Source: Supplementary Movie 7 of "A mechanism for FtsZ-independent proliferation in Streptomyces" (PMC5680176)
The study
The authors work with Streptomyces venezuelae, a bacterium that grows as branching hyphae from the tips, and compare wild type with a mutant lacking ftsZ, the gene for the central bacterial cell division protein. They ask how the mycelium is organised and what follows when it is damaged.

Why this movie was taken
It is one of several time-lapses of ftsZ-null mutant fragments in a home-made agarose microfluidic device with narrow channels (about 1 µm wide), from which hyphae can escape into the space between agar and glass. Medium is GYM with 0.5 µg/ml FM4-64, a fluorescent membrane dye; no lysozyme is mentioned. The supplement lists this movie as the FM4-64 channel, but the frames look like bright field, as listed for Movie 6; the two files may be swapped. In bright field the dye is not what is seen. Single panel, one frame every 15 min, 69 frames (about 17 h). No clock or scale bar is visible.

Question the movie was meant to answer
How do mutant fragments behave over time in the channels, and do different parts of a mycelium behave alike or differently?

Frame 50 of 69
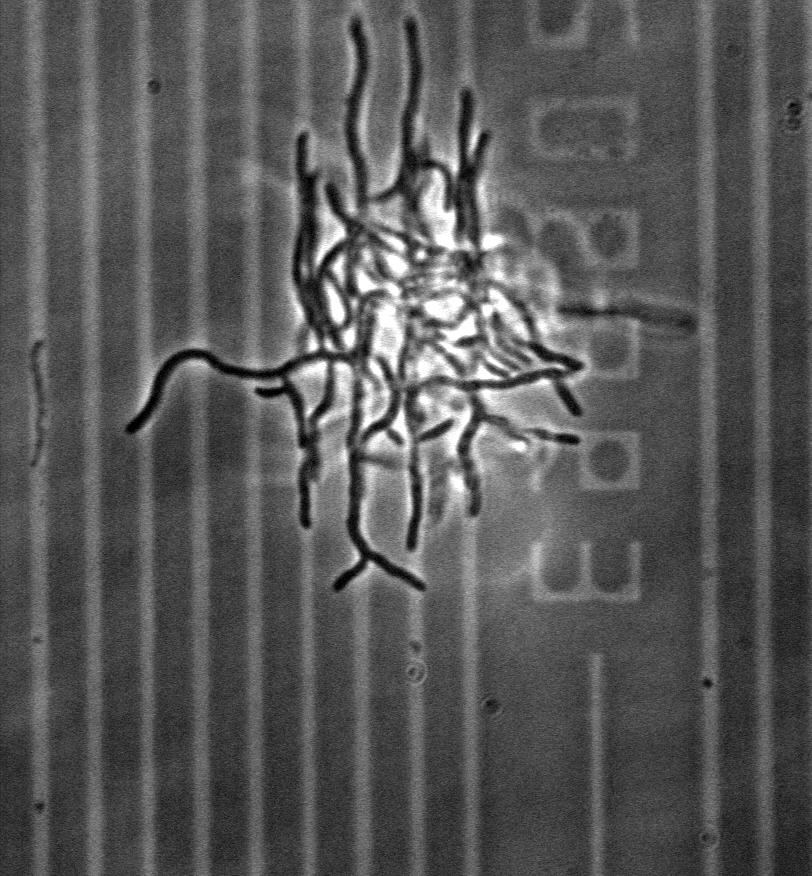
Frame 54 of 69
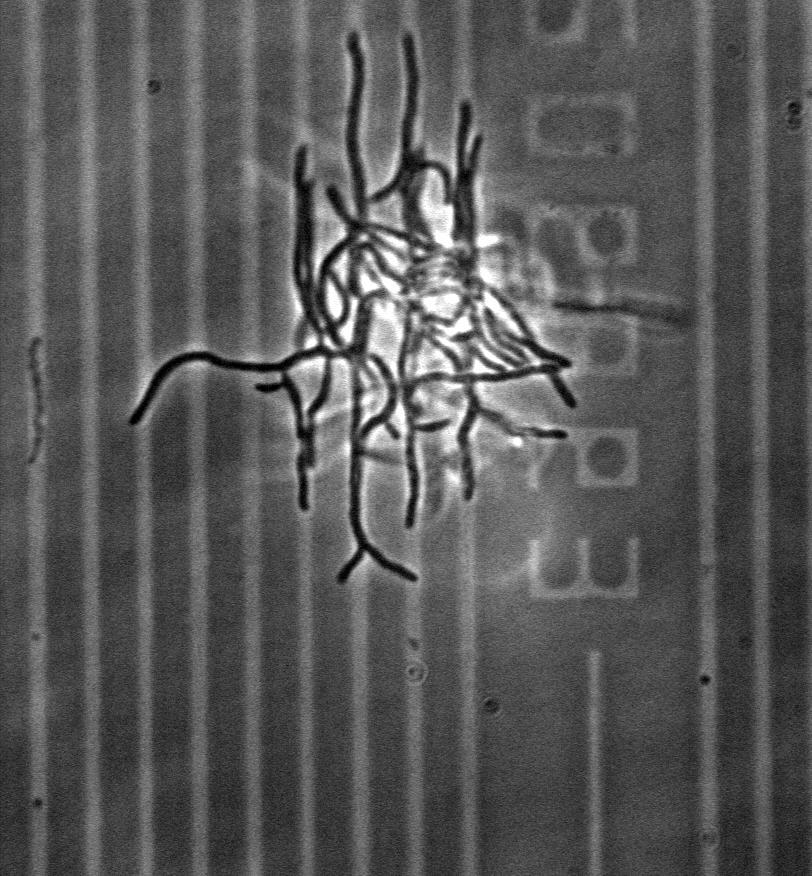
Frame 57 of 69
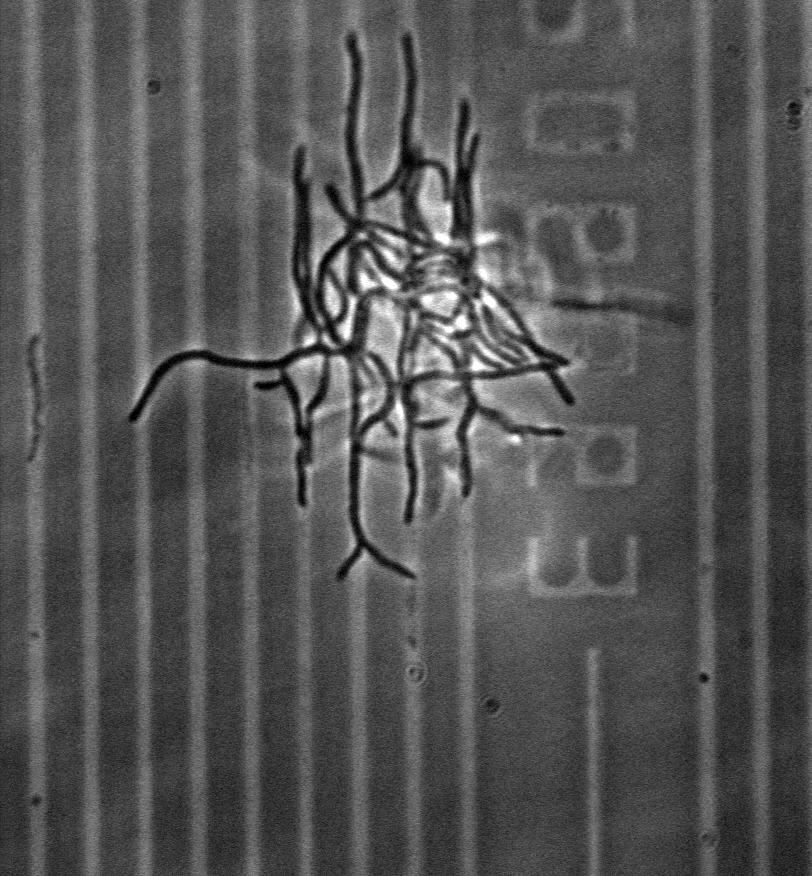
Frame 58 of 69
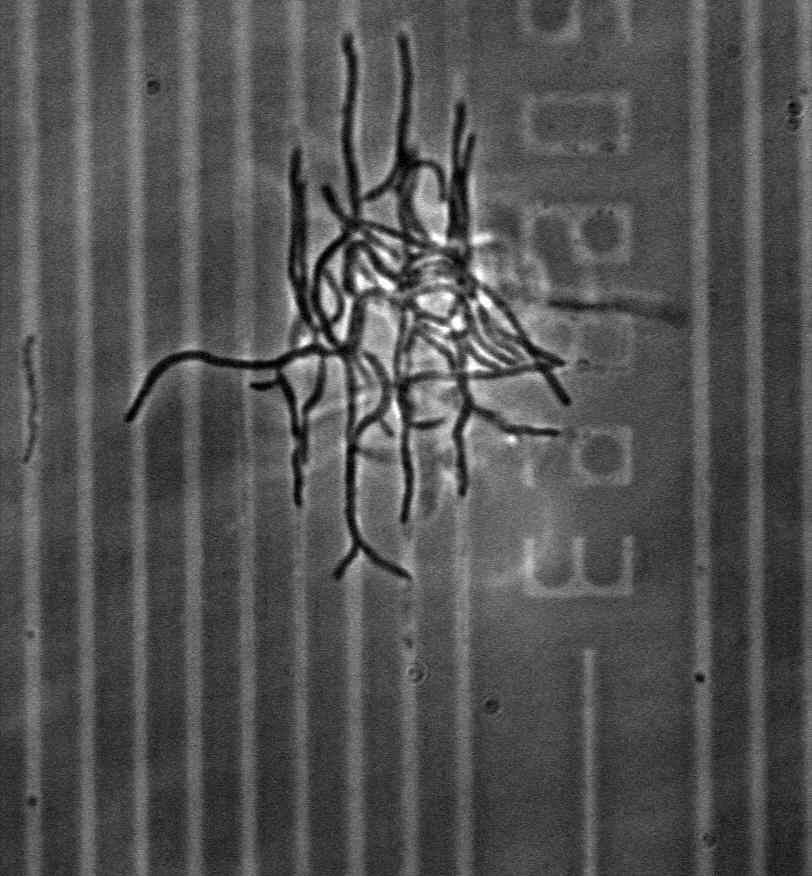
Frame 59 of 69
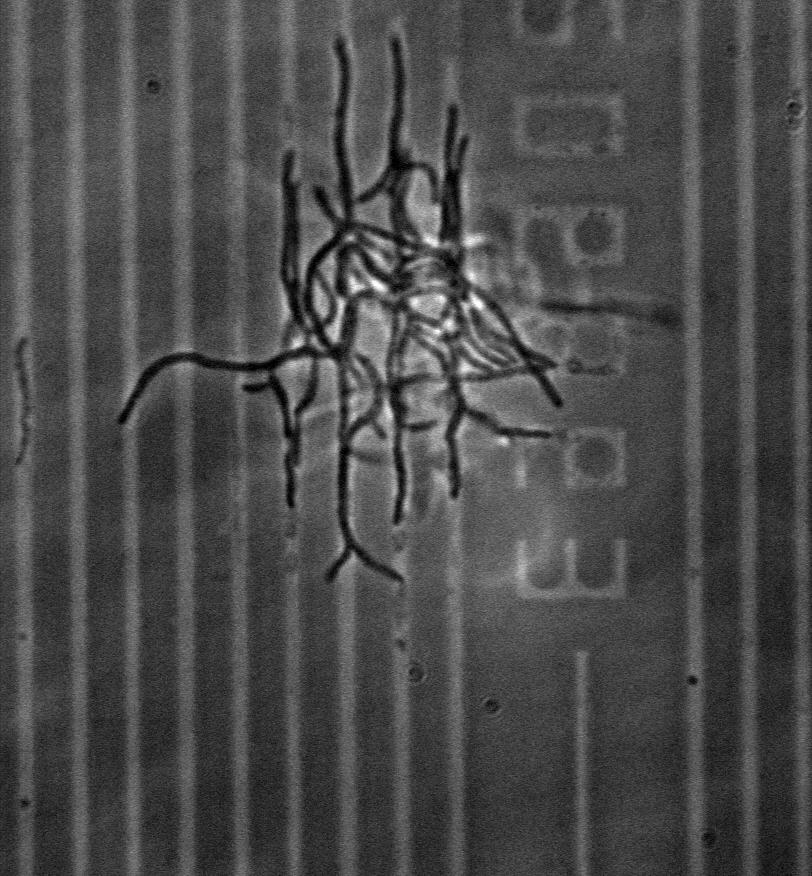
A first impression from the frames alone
Death has two separated steps: recoil first, then loss of optical density about two hours later. Seen: after the recoil the hyphae stay strongly dark with bright halos and fade only slightly through frame 59. By frames 61-62 nearly every arm has lost much of its contrast, while the thin fragment keeps its own. The second step is fairly abrupt and widespread. Established: bright-field contrast depends on refractive index and so on dry mass, whereas turgor depends on retained small solutes. Inference: the first lesion may have passed ions and small molecules while most macromolecules stayed inside, with larger openings or autolysis of membrane and wall following later. The delay is not explained by simple bursting. A field dimming and shift around frame 59 could exaggerate the second step.

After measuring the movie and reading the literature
Dying bacterial colony deflates first, empties later
In 2 of 2 filmed Streptomyces colonies without cross-walls, the filaments shrank and the membrane dye brightened while they stayed dense, and they turned pale about one to two hours later, after stained material had begun to ooze into the channels.

What causes this death, and what leaks first, cannot be tested here: no small-solute, protein or dye-free movie was available. What can be tested is the order of visible events, in two colonies.

Streptomyces venezuelae lacking FtsZ has no cross-walls, so a colony should die as one cell. In the main movie 5 of 5 trackable tips grow until frame 50 and jump back at frame 51, shortening two measured spans by 6.5 and 7.2%. The hyphae stay dark: 0.31 of background at frame 51, 0.33 at 56. Then 8 of 8 segments pale, first 10% at frames 56.2-59.2 and half at 59.6-63.5. Frame 59 is dimmed, but normalised values keep changing afterwards and channel contrast holds. The thin fragment was too faint to be a control.

The same colony in FM4-64 is filed under another label (MOESM10). Dye jumps on the recoil frame; stained material appears outside the hyphae in 3 of 3 zones at frame 54. So there is a stage between the two that the first reader saw.

Movie 4/5 repeats the delay but less cleanly: a partial recoil and local flash at frame 45, a second recoil at 49, extrusion at 50, first 10% loss in 6 of 6 segments at 52.0-54.0. The delay to half-loss is 2.4 h from the first recoil, only 1.4 h from the second. Under lysozyme (one movie) recoil and most paling share one 5 minute interval, with a slow tail.

Best reading, at about even odds: a first membrane lesion drops turgor, contents are later pushed out, and the hyphae drain. Against it, paling is staggered, and in single arms membrane loss does not reliably precede paling: the left arm is half pale with its dye unchanged. One rupture draining slowly through tight spaces is a serious rival.

The paper calls these events lysis within an hour, from frames 60 minutes apart. It notes low-lysozyme colonies that lost turgor but stayed dark, unexplained, and Supplementary Fig. 2 shows dye-bright yet dark hyphae. In Bacillus, pores, wall holes, membrane extrusion and ghosts are a known series, and leaky phase-dark E. coli are known. What remains new is the timing across an undivided mycelium, n = 2: a new case of a known kind.

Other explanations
1. One rupture that drains slowly through narrow channels and branch necks. For: gradual, staggered paling, extrusion along channels, fast paling in the open lysozyme chamber. Against: no stained material outside for 3 frames after recoil in the main colony. 0.35; not excluded.
2. Prophage-like holin and endolysin, or other autolysin release: membrane pores, then wall holes, extrusion, ghosts, as in B. subtilis. Fits all stages; no phage or enzyme evidence here. A cause compatible with the best reading; 0.2 as trigger.
3. Light plus dye damage or starvation as trigger. For: dye imaged at every time point. Against: Supplementary Fig. 3b shows an intact mutant colony beside a lysed one in one dyed field. 0.25 as trigger.
4. Illumination, focus or drift as sole cause: 0.02. Against: Movie 4 shares the dip at 59 but pales at 52-56.
5. Device-wide shock: 0.03. The two colonies recoil at frames 45/49 and 51 in what looks like one run.

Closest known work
PMC5589764 (opened, passages), nearest for mechanism: B. subtilis holin pores, then endolysin wall holes, membrane extrusion and low-density ghosts, with FM4-64 and SYTOX. Same stages in outline; differs in known prophage trigger, single cells, and no recoil or density timing in the passages read.
PMC5680176 (source, opened): same movies; notes lost turgor with retained phase darkness under low lysozyme, unexplained; no timing.
PMC3869158 (opened, passages): shocked E. coli may lose GFP yet stay phase dark, while others burst; alternative fates, not stages in one mycelium.
PMC4990651 (opened, passages): S. coelicolor takes YOPRO-1 before propidium iodide; graded permeability, static.
PMC8748795 (opened, passages): cross-wall-less sepX mutant lyses often; no staging in passages read.
PMC8372035 (abstract only): single-cell beta-lactam lysis.
Left as new: the colony-wide timing (recoil and dye rise, extrusion, paling) in an undivided Streptomyces mycelium, n = 2.

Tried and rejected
Rejected: frame-59 dimming, focus or drift as cause; device-wide shock.
Withdrawn after checking: 'all segments fade together' (10% loss spans 56.2-59.2, half-loss 59.6-63.5), and 'local extrusion precedes local paling' (mixed; fails in the left arm).
Failed or limited: thin-fragment contrast equals empty channel; one of six tips not trackable; contrast at frames 46-50 unusable because masks are post-recoil; about 5% of hyphal pixels saturated in FM at 51-52; FM mask medians already rose before recoil (53 at frame 46 to 76 at 50) as hyphae grew into the mask; one Movie 4 tip left the frame and one advanced at frame 45. Lysozyme recoil was judged by eye only.

